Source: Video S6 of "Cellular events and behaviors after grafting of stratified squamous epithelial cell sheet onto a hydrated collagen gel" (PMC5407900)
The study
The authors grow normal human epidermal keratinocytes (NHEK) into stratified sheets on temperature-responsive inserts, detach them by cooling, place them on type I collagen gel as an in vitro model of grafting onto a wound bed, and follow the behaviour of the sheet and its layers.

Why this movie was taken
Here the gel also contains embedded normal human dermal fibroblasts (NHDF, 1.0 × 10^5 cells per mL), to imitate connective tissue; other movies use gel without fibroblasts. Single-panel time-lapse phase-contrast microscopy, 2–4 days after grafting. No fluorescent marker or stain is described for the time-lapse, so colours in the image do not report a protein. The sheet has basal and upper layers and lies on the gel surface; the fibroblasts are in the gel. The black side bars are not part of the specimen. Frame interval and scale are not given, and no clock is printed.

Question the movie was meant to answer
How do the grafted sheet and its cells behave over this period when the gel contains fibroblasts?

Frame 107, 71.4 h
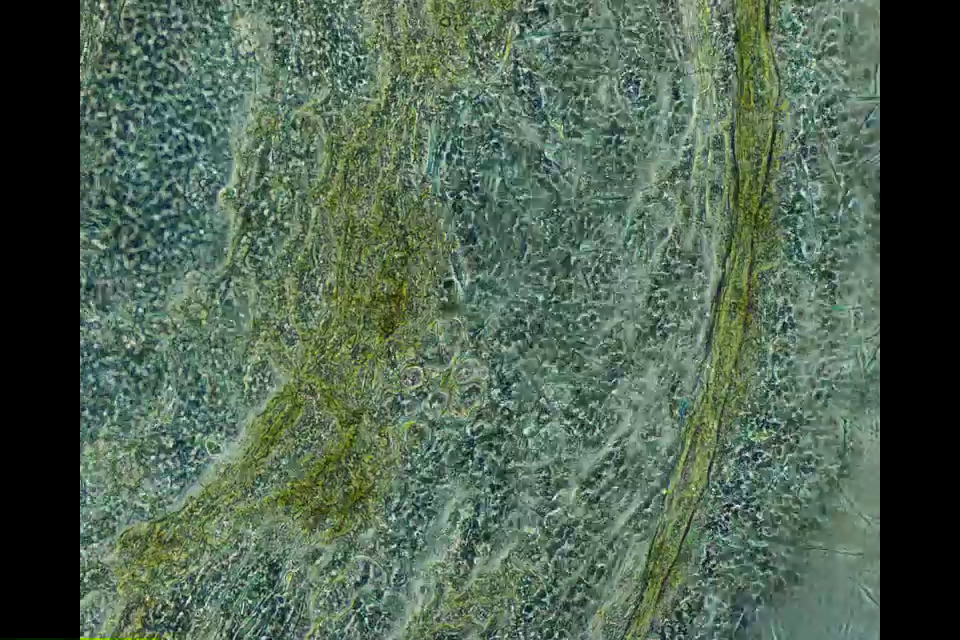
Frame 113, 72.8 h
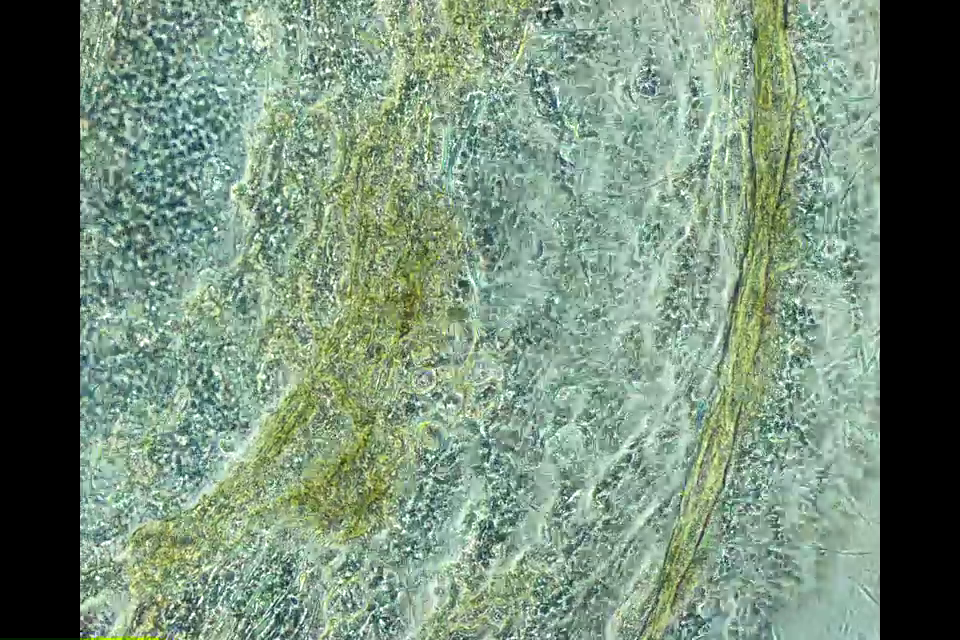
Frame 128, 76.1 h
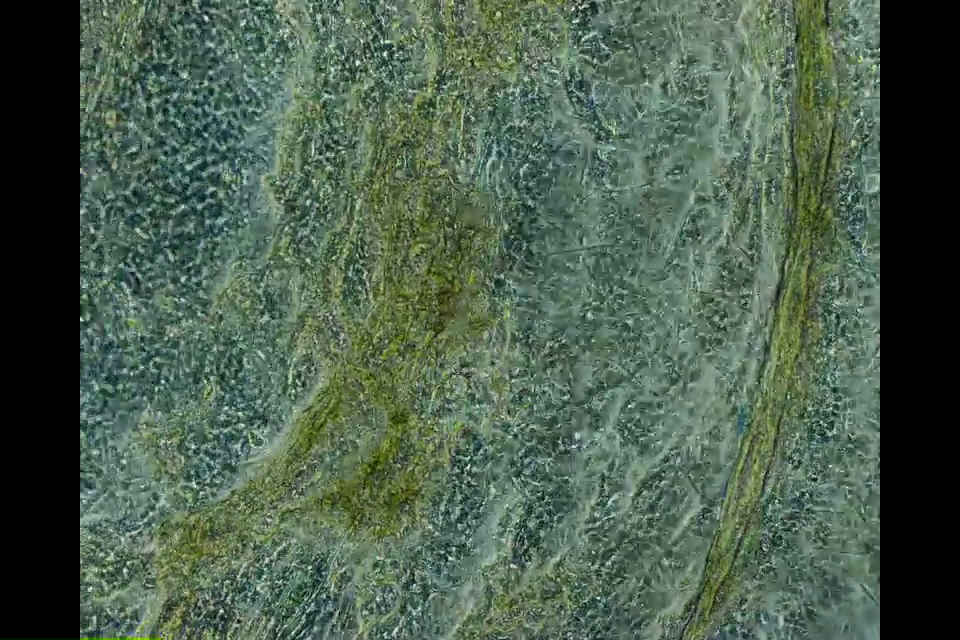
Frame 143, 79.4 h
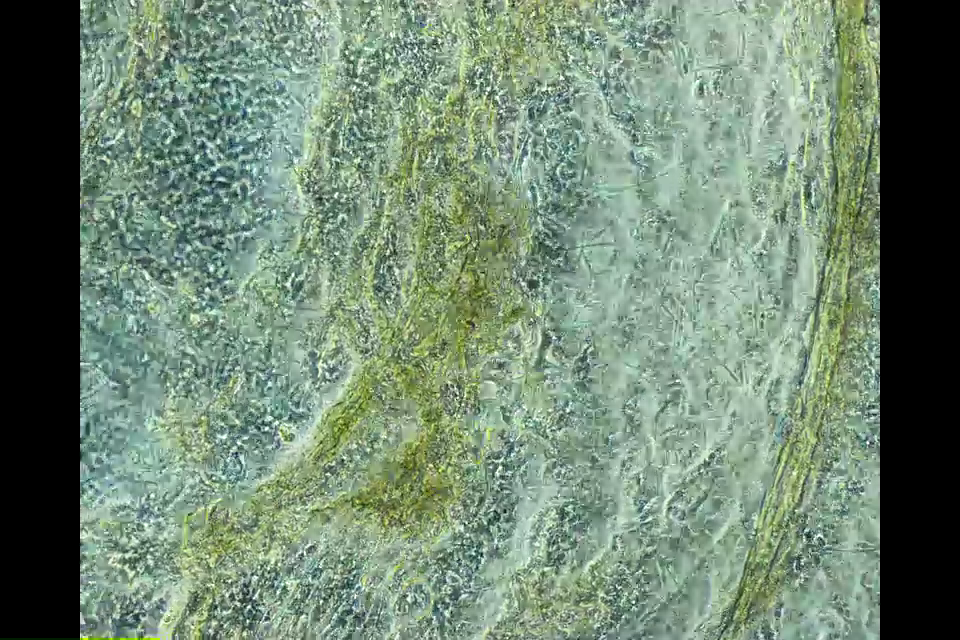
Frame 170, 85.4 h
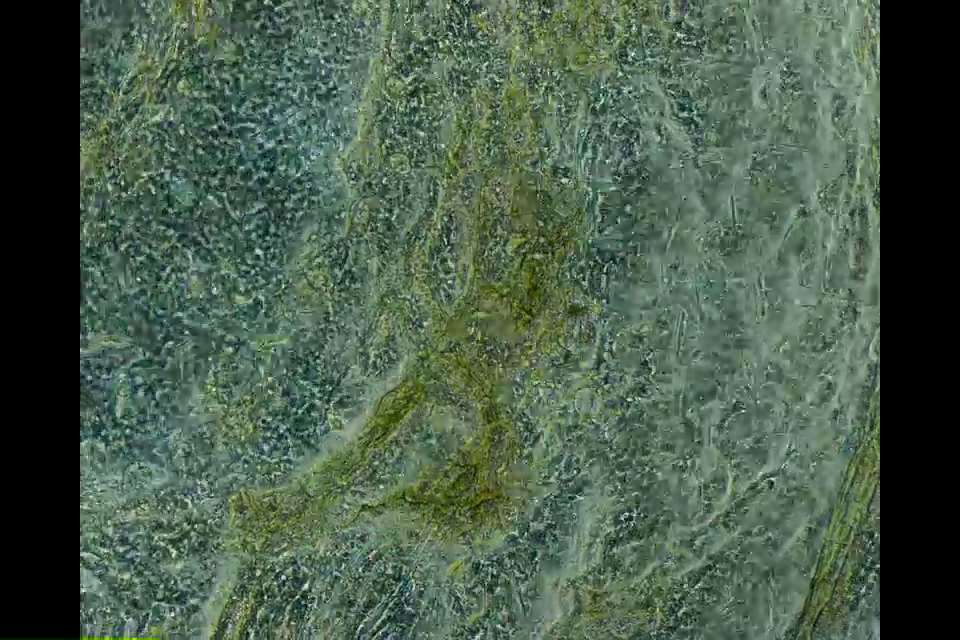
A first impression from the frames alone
Dense upper material resolves into a cord-and-node network around a triangular opening. Seen: broad diffuse patches become sharper strands meeting at dense nodes around a persistent triangular window. The window widens while the sheet lengthens, then holds when the dense material moves as one piece. The lower epithelium shows no gap. Inference: differentiated layers may part under strain and draw back into cords over an intact basal layer, a possible mechanical route to loss of the upper graft layers. A pre-existing thin patch revealed by changing light is the main alternative.

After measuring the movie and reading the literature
A window widens in a spreading skin graft
In one film of a cultured skin-cell sheet spreading over gel, a thin spot already present in its dense material widened into a clearer triangular window, more than the average spreading of the sheet around it would give, and then grew much more slowly; the cause was not tested.

The cause of this change is untested: the film has no layer marker, no section and no cut cord. The local strain test that could be run came out mostly against the first reader's simple mechanical picture.

A stratified keratinocyte sheet on fibroblast-seeded collagen spreads between days 2 and 4. Within its dense yellow material, one pale spot becomes a triangle bounded by three bands. This is one window in one movie.

The widening is real. Brightness jumps and every picture is repeated three times, so I used one copy of each and a colour ratio. Window area rose from 6,072 to 17,632 pixels between frames 77 and 218 and did not follow brightness. Mean tissue stretch around it was 1.35-fold in area. With that removed, signal in the window fell from 0.63 to 0.19 of the cord signal, alike in bright and dark frames, and slowed after about frame 182. Those masks were drawn from late frames, so the size of the fall is biased; the area measure does not use them.

Several results weaken the report. The spot was already visible well before frame 107. Fixed thresholds leaked out of the window, so its rim is not closed. Narrowing of the bands is an impression; I did not measure width. Unevenness of dense material rose only slightly and partly follows brightness. Total dense signal did not fall, but follows lighting. Of five local patches, two stretched more than average, one of them centred on a cord; the window centre, eastern cord and node did not.

Uneven thinning from an existing weak spot remains the likeliest reading, at about 40%. Unfolding of a crease, tearing with draw-back, and shedding of upper cells remain open. Cells continue across the window, but which layer they belong to is unknown.

No replicate exists: 0 of 4 other films opened show such a window, and none is the same stage with fibroblasts.

The paper has part of this. Its day-7 photographs show strands around dark openings, with and without fibroblasts, and its cartoon draws the upper layer breaking up over basal cells. The text reports thinning and transparency and suggests peeling. Work I opened on contracting keratinocyte sheets and holes in single-layer epithelia is related but different. What is left as new is a time course of one window outgrowing the mean stretch of its surroundings.

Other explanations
Shares of the same 100%. Unfolding of a crease left by earlier shrinkage, about 20%: would widen the gap without local stretch, fits the centre patch at 1.14x; untested. Tearing and draw-back into cords, about 15%: fits a clear centre without stretch; no rupture, recoil or separate layer motion resolved, and cord width not measured. Shedding of upper cells, about 15%: authors invoke peeling after day 5; no flakes in sampled frames; dense signal total cannot decide because it follows brightness. Focus change, about 5%: cords stay sharp in the same frames. Uniform stretch of a fixed pattern, about 3%: predicts 1.35x and a constant ratio. Lighting revealing a fixed thin patch, about 2%: bright and dark frames agree, though the patch did pre-exist.

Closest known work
PMC5407900 (source, opened): nearest. Same sheet and end state (Fig 6A) and a drawn break-up of upper layers (Fig 7F). Left as new: the time course of one window and its growth beyond mean stretch. PMC3599259 (opened in passages): free keratinocyte sheets contract and cohesion needs the cytoskeleton; no spreading or windows. PMC13469578 (opened in passages): model of holes in single-layer epithelia by strain localisation, citing MDCK and Trichoplax rupture; full-thickness holes, not a thinning over continuing cells. PMC4784948 (abstract only): contractile suprabasal canopy in placodes. PMC13436786 (abstract only): theory of necking in stretched epithelia.

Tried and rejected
Fixed-threshold area: leaked in nearly every frame. Pre-f68 tracking: stuck at the border. Dense-signal total: follows brightness, cannot separate redistribution from loss. Ring closure: noisy. Five local strain patches: 2 of 5 above average, against strain concentration at the window centre. Rim width and strand angles were not measured. Searches for suprabasal tearing, necking, holes and graft break-up gave no direct precedent; the search matches titles and abstracts only, so absence is weak evidence.

